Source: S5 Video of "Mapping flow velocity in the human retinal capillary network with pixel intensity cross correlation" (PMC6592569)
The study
The authors film blood moving through the smallest vessels of the living human retina with an adaptive optics flood-illuminated ophthalmoscope, and test a new method of computing flow velocity from pixel intensities against existing automated methods.

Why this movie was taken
It is a longer sequence from one young, healthy volunteer, used as input for velocity measurement. No dye or label is used; contrast comes from the tissue and blood themselves, imaged at 593 or 750 nm (which one is not stated here). Both panels show the same frames of the same retinal field: top, raw data; bottom, after temporal filtering that subtracts each pixel's rolling mean intensity and slow drifts, so that moving material stands out. Frames were registered for eye translation, so the outline of the field may shift against the black surround. Acquired at 300 frames per second; the file contains many repeated frames, so playback time is not a reliable clock. No clock or scale bar is printed.

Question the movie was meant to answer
How does blood move through the individual capillaries in this field, and does its speed differ between vessels or over time?

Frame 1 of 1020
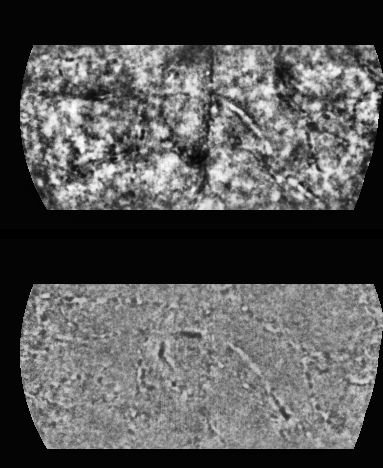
Retinal capillaries deliver oxygen and glucose to the inner retinal neurons through tubes about as wide as a red cell, so red cells deform and pass in single file, separated by plasma gaps and occasionally held up behind a slower white cell. Arterioles upstream pass on the heartbeat's pressure pulse, while each branch's resistance, set by its calibre, path length and cell content, determines its share of flow. The experiment asks how fast cells travel in each branch and whether that speed varies between branches or with time.

In this frame the capillaries carry unevenly packed blood. The long oblique capillary shows a bright stretch leading into a dark segment in the filtered panel, and shorter dark segments lie on the arch and the far side of a central loop, whereas most of the tissue between vessels is nearly uniform. These segments are probably alternating red-cell trains and plasma-rich gaps, but without a label, and with refraction as well as absorption shaping contrast, I cannot say which polarity is which. The raw panel is dominated by static tissue texture, probably including the photoreceptor mosaic, with the same oblique vessel visible as a bright line edged by dark. One frame gives neither direction nor speed, so flow itself has yet to be shown.

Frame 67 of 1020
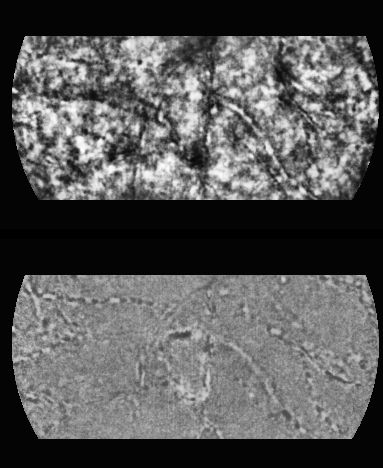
Blood travels up the oblique capillary, round the arch of the central loop and down its far limb as separate cell groups, and it speeds up sharply within this interval. Dark segments follow that route one after another, so the arch empties and refills and no cell is lodged there. The group on the arch at the start creeps round the bend, whereas a later one covers the same stretch in about half the time. Neighbouring capillaries accelerate together from about frame 15, to roughly twice their starting speed, as expected when a heartbeat's pressure pulse reaches the bed, although no pulse was recorded.

At the foot of the far limb, contrast turns from dark to bright, and the bright patch then climbs a steep branch that crosses the arch. The cells therefore probably continue there, with their contrast changed by the vessel's depth or tilt. The upper-left branch carries short, regularly alternating beads, probably evenly spaced single-file cells, which move toward the loop's side. In other microvessels, uneven splitting of cells at bifurcations produces such differences in packing.

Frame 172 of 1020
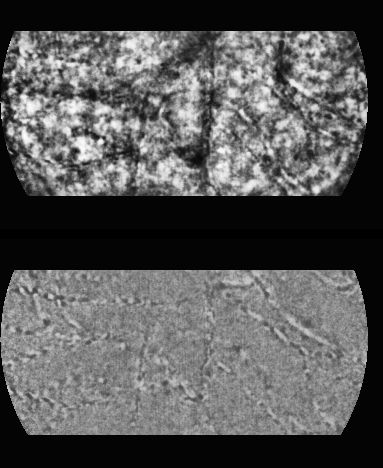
Capillary flow now slows gradually in every branch I can follow, as expected in the falling phase of a heartbeat's pressure pulse. Speed drops by nearly half between the start and end of the interval, without any branch stopping. Cell groups keep entering the loop: a long, broken train climbs the oblique capillary, rounds the arch and breaks up in the far limb, and a compact group follows it along the same route. Between them the oblique capillary holds bright or faint stretches, probably plasma-rich gaps, and after the second group it is left with scattered fragments.

Neighbouring branches carry different loads at the same moment. Toward the upper right, a long dark segment gives way to a long bright one while adjoining vessels carry short beads, and the upper-left branch stays finely beaded. The long segments are probably cell trains and the plasma gaps between them, perhaps formed where cells divide unevenly upstream or queue behind a slower cell. The loop's present faintness does not show that its flow stopped, since the filter also hides evenly packed blood.

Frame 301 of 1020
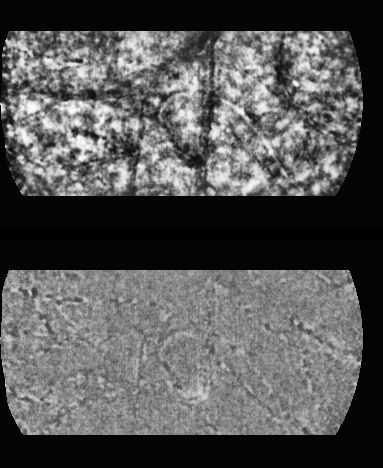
The capillaries pass through their slowest phase and then accelerate abruptly together, so the flow repeats the surge seen near the start. Speed falls until about frame 265, then more than doubles within some 20 to 30 frames. The two accelerations are about 260 frames apart, which fits one heartbeat at 300 frames per second if the frames are consecutive. Because several branches change at once, the cause is probably upstream pressure rather than a local plug.

The oblique capillary delivers cell groups throughout. One pair moves slowly into the loop, and a later compact group enters while flow is slow, is carried round the arch during the surge, and has just become a bright patch at the foot of the far limb. Toward the right edge, two beaded capillaries run into one that climbs parallel to the oblique vessel, so blood merges at that junction. The upper-left branch mostly keeps its beads, with occasional longer segments, so its packing is fairly steady but not fixed. Each branch keeps its own loading while sharing the same changes in speed.

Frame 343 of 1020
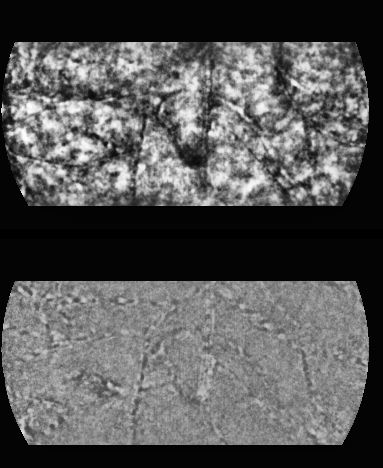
Blood in the oblique capillary flows toward the central loop, now at close to its fastest pace. A small, broken cell group passes low in the vessel, at its upper end, round the arch and down the far limb within about 25 frames, then gives way to a mostly bright or faint lumen, so no blockage is seen. Speed stays high in the neighbouring branches and begins to ease only toward the end, which fits the early part of a heartbeat's pulse.

A second steep vessel lies just outside the loop's far limb, separate from the branch that crosses the arch. In it, a short bright piece is followed from below by a long, broken dark file, also visible in the raw panel, so blood there probably ascends. A transverse capillary crosses this outer vessel and reaches the loop's far limb; it carries beads and then a longer dark line. Beads persist in the upper-left branch. The branches therefore share the surge in speed but receive their cells on separate schedules.

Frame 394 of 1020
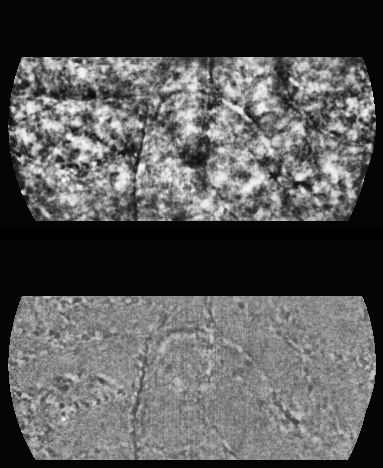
Compact groups of cells keep travelling up the oblique capillary and round the central loop, now at a gradually falling pace. One dark segment rounds the arch while smaller ones follow it at the top of the oblique vessel, and a larger group enters below as they leave. The falling speed is shared by neighbouring branches, as expected after the peak of the pulse.

A bright stretch in the transverse capillary moves across the outer steep vessel and on into the loop's far limb. The transverse capillary therefore joins that limb, adding its blood to what arrives over the arch, and the two streams leave together through the foot. The outer steep vessel meanwhile changes from dark to bright and back to dark, each change entering low and moving upward. Its blood ascends, and the fronts move faster there than groups do in the oblique capillary. These long phases are probably red-cell trains and a plasma-rich gap, though which polarity is which remains unproven. The upper-left branch keeps its own fine beads.

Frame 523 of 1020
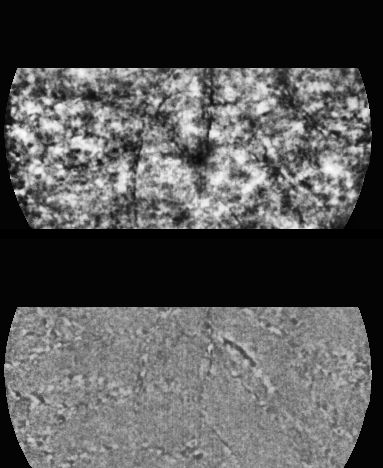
Flow in the capillaries runs down to its slowest phase again, so the cycle of surge and decline repeats. A compact dark group takes about 25 frames to climb the visible oblique capillary early in this interval, whereas a later one needs about 40. The first rounds the loop, descends the far limb and is followed by a bright patch in the steep branch. The oblique vessel then carries only weak contrast for a while before the second group enters low and reaches its upper end, where the usual bright raw line is lost. The second group can be followed step by step, so this is one train lengthening as it climbs rather than two different ones.

The outer steep vessel receives another bright phase and then a dark one, both arriving from below, which confirms that its blood ascends. It later fades in the filtered panel yet stays dark in the raw one, probably because evenly packed flow is hidden by the filter. The transverse capillary brightens and breaks into beads on its own schedule. Slowing is therefore shared, while loading is not.

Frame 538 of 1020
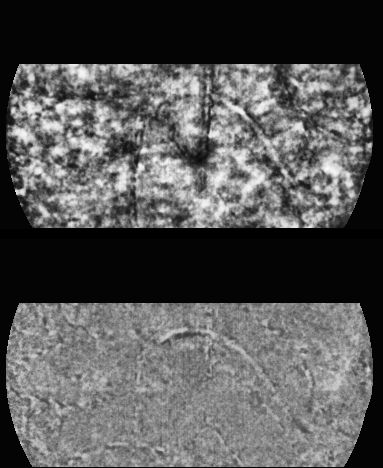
Blood in the oblique capillary moves toward the central loop and passes around its arch just as the next surge begins. The dark segment near the capillary's upper end shortens there as its trailing end nears the loop. Dark contrast then lies on the arch and begins to turn down its far side, while a bright stretch lengthens behind it. A single group of cells, perhaps including a larger cell, has passed from one vessel into the other, so the two are continuous. Neighbouring capillaries start to move faster toward the end of the interval, so the loop is not speeding up alone.

The bright raw line returns along the oblique capillary as the segment leaves, consistent with a plasma-rich gap, though the polarity is still uncertain. A new dark segment low in the vessel edges upward behind that gap.

The steep branch that crosses the arch, through which the loop drains, stays dark in the raw panel with little filtered contrast, so its own speed cannot be judged here.

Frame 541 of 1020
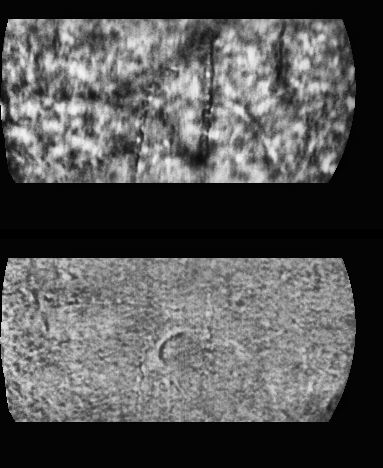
The cell group continues round the loop, so blood that climbed the oblique capillary is now descending the loop's far side. The dark segment's trailing end leaves the top of the arch and its leading end moves down the far limb. It stays a compact, curved piece with a bright outer margin, as expected of one packed train, or a larger cell with followers, moving as a unit. This supports the direction and the continuity of the two vessels, and nothing lodges at the bend.

The eye moves quickly here, probably a microsaccade, and the resulting smear weakens the oblique capillary's bright line, so that fading does not show a change in its filling or flow. The steep branch that crosses the arch now looks like a dark column dotted with bright points in the raw panel, perhaps small gaps between cells. With little filtered contrast there, I cannot follow its cells over so short an interval.

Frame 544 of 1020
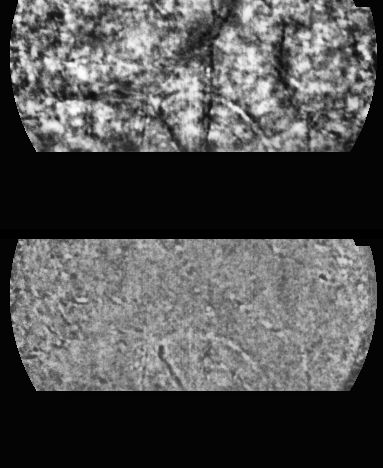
The cell group leaves the arch and moves on down the loop's far limb, so blood from the oblique capillary drains through that limb. The dark segment's trailing end slips off the bend, and dark contrast now runs straight down the limb to the edge of the imaged field. The raw panel shows it too, so this is not just filtering. The visible dark length has grown: the train may be stretching, or smear from the eye movement may have hidden cells already ahead of it. The thicker trailing end could be a larger cell, but nothing here identifies it. The last step is larger than the one before it, in keeping with the faster flow now setting in across neighbouring branches, though smear makes a single step unreliable.

Behind the train, the arch is clear and the oblique capillary's bright line is sharp again. This confirms its fading was smear, and fits a plasma-rich gap following. The foot of the limb now lies outside the field, so this group's arrival in the steep branch is not seen.

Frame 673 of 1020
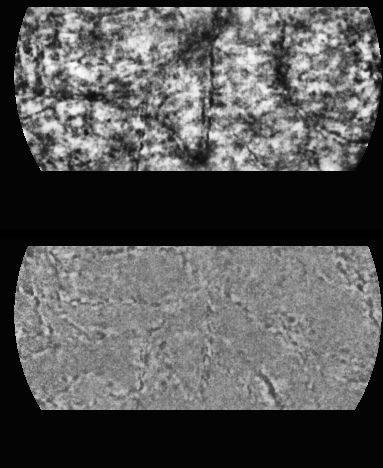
Two further cell groups complete the route from the oblique capillary round the loop, the first during fast flow and the second as flow begins to ease. Each dark segment climbs the oblique vessel, curves round the arch and descends the far limb, and then a bright patch appears at the foot and rises through the steep branch. In the first passage the bright foot appears just where the dark group arrives, while the gap behind it is still on the arch. The group's contrast therefore probably inverts at the foot, where the vessel may change depth, and the loop drains upward through the steep branch. A third dark segment then enters low in the oblique vessel.

The transverse capillary carries a long dark line that runs into the far limb and toward the foot, so it feeds the loop rather than the vessel outside it. The steep branch regains bright and dark beads along its length, so its contents are being renewed. A slender capillary above and parallel to the oblique one carries short beads with occasional longer pieces, so its loading differs from its neighbour's long trains.

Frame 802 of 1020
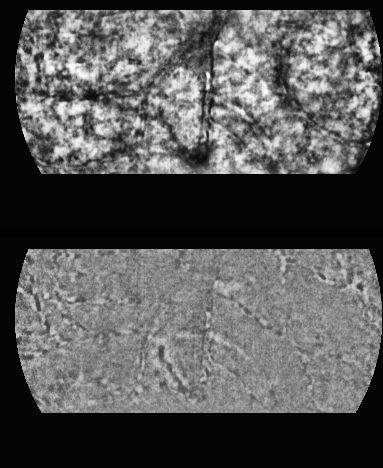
Two cell groups follow the same route through the slowest phase of flow, and the second is caught by a new surge as it rounds the loop. The first creeps up the oblique vessel, round the arch and down the far limb; a bright patch then fills the foot and lower steep branch, so its cells probably continue upward there. The second takes longer still to reach the arch and then moves off faster, just as neighbouring branches accelerate. Their pace is therefore not steady but follows a bed-wide cycle that repeats after about 260 frames.

The slender capillary above the oblique one carries a long bright stretch that can be followed up to the top of the steep branch, beside a broad dark vessel in the raw panel. Its blood therefore ascends toward that vessel, probably a collecting venule. Spaced dark beads follow the bright stretch, so this capillary's loading is not consistently fine. The steep branch shows pale and beaded stretches within its dark column, so its contents are being renewed.

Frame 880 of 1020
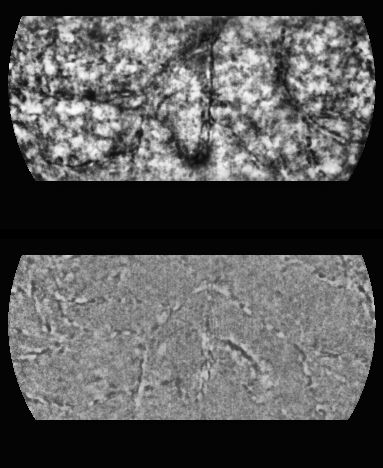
The surge passes its peak and flow eases again, while the loop empties its cell group into the steep branch. As the dark group leaves the far limb, the foot and then the steep branch brighten while a separate bright stretch, probably a plasma-rich gap or partly a filter rebound, still lies on the arch. The brightening is therefore more likely the group itself with inverted contrast than the gap behind it. A weaker dark segment then crosses the arch and limb, and later a long dark segment with a bright margin fills the oblique capillary's upper half, probably the next train.

The transverse capillary carries a dark stretch and then a bright one, which crosses the vessel outside the loop and runs on into the lower far limb. It therefore feeds the loop's outflow on its own schedule. The slender upper capillary and the vessel outside the loop both lead up to the top of the steep branch. They look like an outer arch, but blood in the slender capillary moves toward the apex, and the outer vessel was seen to ascend as well. They probably converge there on a shared collecting vessel rather than forming one continuous path.

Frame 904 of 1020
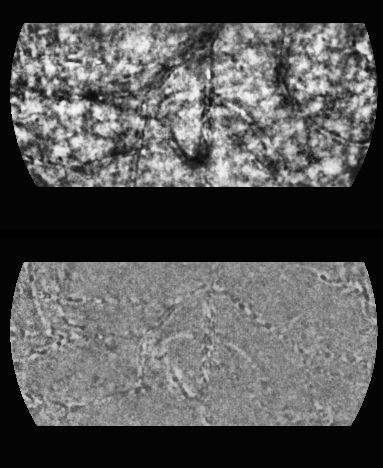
A cell group passes as a unit from the oblique capillary around the arch and down the loop's far limb, a complete passage in small steps. Its dark segment moves up the oblique vessel, crosses the steep branch, curves around the bend and breaks into smaller pieces along the limb. The small steps make this one group rather than successive trains. The thin bright line now left along the oblique capillary and arch fits a plasma-rich gap following. The group moves much faster than those that passed during the preceding slow phase, although flow across the bed is already declining.

The steep branch keeps its own beads as the group crosses, so the vessels probably overlap at different depths rather than join there. The limb's contrast then reaches toward the dark curve at that branch's foot, where the two connect, though this group has not yet entered it. The slender upper capillary goes from a long dark segment to spaced beads on its own schedule.

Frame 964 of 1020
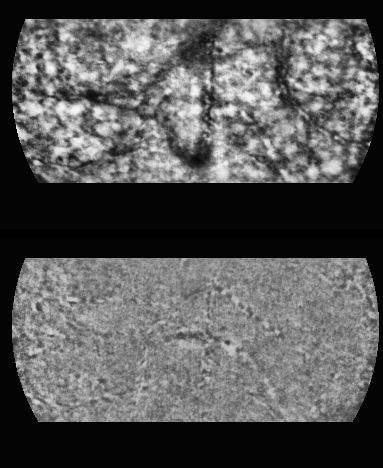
Another cell group follows the established route into the loop, while flow across the bed slows again. The previous group first leaves the far limb: the foot brightens as it arrives and the brightness then climbs the steep branch, as expected if the loop drains upward through it. After the arch empties and the oblique capillary goes faint, a dark segment with a bright margin appears low in the oblique vessel, next lies in its upper half, and now stretches along the arch. Darker beads and a bright piece trail it just before the steep branch, so the train may be breaking up or be followed by separate cells. Neighbouring branches lose speed over the same frames, so the slowing is shared and not caused by this train. Eye movement or focus softens the current frame, and that alone explains the fading elsewhere.

In the transverse capillary, a bright stretch shifts toward the loop's far limb, in the direction already seen. The slender upper capillary keeps its beads, on an independent schedule.

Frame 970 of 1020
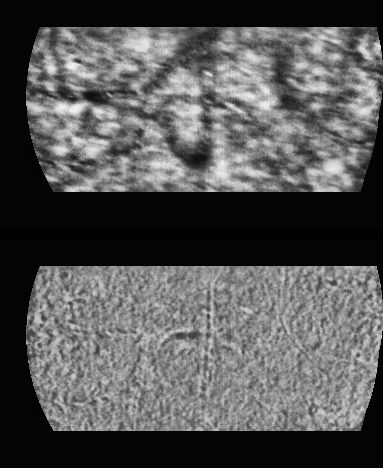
The cell group stays together as it rounds the loop, and its trailing end now clears the steep branch while its leading end starts to turn toward the far limb. The separate dark bead that trailed the train is no longer distinct, and darkness first extends across the steep branch before retreating onto the arch. The straggling cells may have closed up behind the train rather than fallen away, though smear could hide a gap. A bright piece still follows in the oblique capillary, fitting a plasma-rich gap. The overall advance is small because flow is slow throughout the bed at this moment; nothing singles out the bend as a place of delay.

The steep branch gains bright points in the raw panel, then shows a row of dark beads between bright edges. This is compatible with spaced single-file cells, though rapid eye movement now smears the field and could enhance these edges. The same smear means that the loss of beads in the slender upper capillary, and the curved lines newly visible along the right-hand vessel, do not show altered flow.

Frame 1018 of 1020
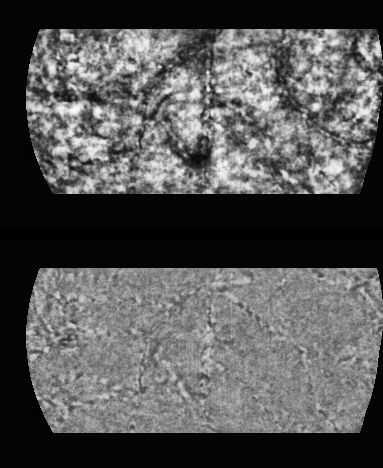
The cell group finishes its turn, descends the loop's far limb and probably enters the steep branch, all at the pace of another slow phase. The dark segment moves from arch to bend and down the limb to the branch's foot. The foot then turns bright, and the bright patch climbs the lower steep branch. The order and timing suggest that this is the same group with its contrast inverted, as in earlier passages, rather than the gap behind it. The loop and steep branch are therefore one hairpin path with upward outflow, although individual cells cannot be followed through the turn.

The slender upper capillary keeps spaced beads moving up toward the top of the steep branch. The vessel outside the loop also leads to that point, and the transverse capillary crosses it to reach the far limb, so the slender and outer vessels converge at the apex.

Overall, neighbouring capillaries carry separately timed, unevenly packed blood but speed up and slow down together. Their speeds also differ within the same moment: a second oblique capillary below the first, which feeds the steep branch, moves at little more than half its neighbour's speed.

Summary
Retinal capillaries carry deformable red cells in narrow files, and each branch's resistance and the splitting of cells upstream set what it receives. Without a label, dark and bright segments are probably cell trains and plasma-rich gaps, but polarity is unproven and some bright edges may be rebound from the filter. Times are frame numbers.

Throughout the movie, compact cell groups climbed the oblique capillary, rounded the inner loop's arch and descended its far limb. Passages can be followed at 1–67, 257–301, 490–545, 569–597, 671–739, 881–913 and 943–1007. At the limb's foot the strong groups were followed by a bright patch that climbed the steep branch, so the loop is probably one hairpin that drains upward. The transverse capillary fed the far limb. A slender upper capillary and a vessel outside the loop both carried blood up to the top of the steep branch, next to a broad vessel that is probably a collecting venule. Flow surged at about frames 15, 277, 539 and 795 and declined in between. No lasting blockage was seen.

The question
The movie answers both parts in relative terms. Blood moves as discrete, unevenly packed groups in some vessels and as fine beads in others. Speed changes over time: in the vessels that could be tracked, it rose roughly two- to threefold within some 20–30 frames and then fell gradually. The surges were 256–262 frames apart and shared by all these vessels. The same laboratory later described 300-frame-per-second recordings lasting up to 3.4 s, about 1000 frames [PMC10575526]. If these 1020 frames are likewise consecutive, the cycle lasts about 0.87 s, close to 70 per minute, so the heartbeat is the likely cause. No pulse was recorded, and repeated frames would change this estimate.

Speed also differs between vessels. In the slow phases, relative to the oblique capillary, the second oblique capillary below it moved at about half the speed, the slender upper capillary at about four fifths, and the transverse capillary at nearly twice the speed. The outer vessel was also faster, less precisely measured. Evenly beaded vessels can be misread in fast phases, so these comparisons rest on slow ones. Absolute speeds need a scale.

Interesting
1. Dark groups were followed by bright patches after they passed the foot of the far limb, with longer delays when flow was slow (for example 579 to 595, 703 to 739, 893 to 911). A change of vessel depth, which alters focus, is a likely reason; bright plasma behind each group is the rival reading. Focus stepping or depth-resolved OCT angiography could test it.

2. Speed rises and falls together, but loading does not. The loop received long groups while the slender upper capillary often carried beads. Uneven splitting upstream is one explanation. In human parafovea, daughter vessels with dark cell-aggregate tails carried faster flow than those without [PMC3935927]. Filming the feeding junctions and counting cells per branch could test whether that applies here.

3. All the vessels measured pulsed strongly. In other human capillaries, pulsatility falls with distance from the feeding arteriole [PMC10575526]. Tracing each path back to its arteriole, with a pulse recording, could show whether distance also explains the speed differences here.

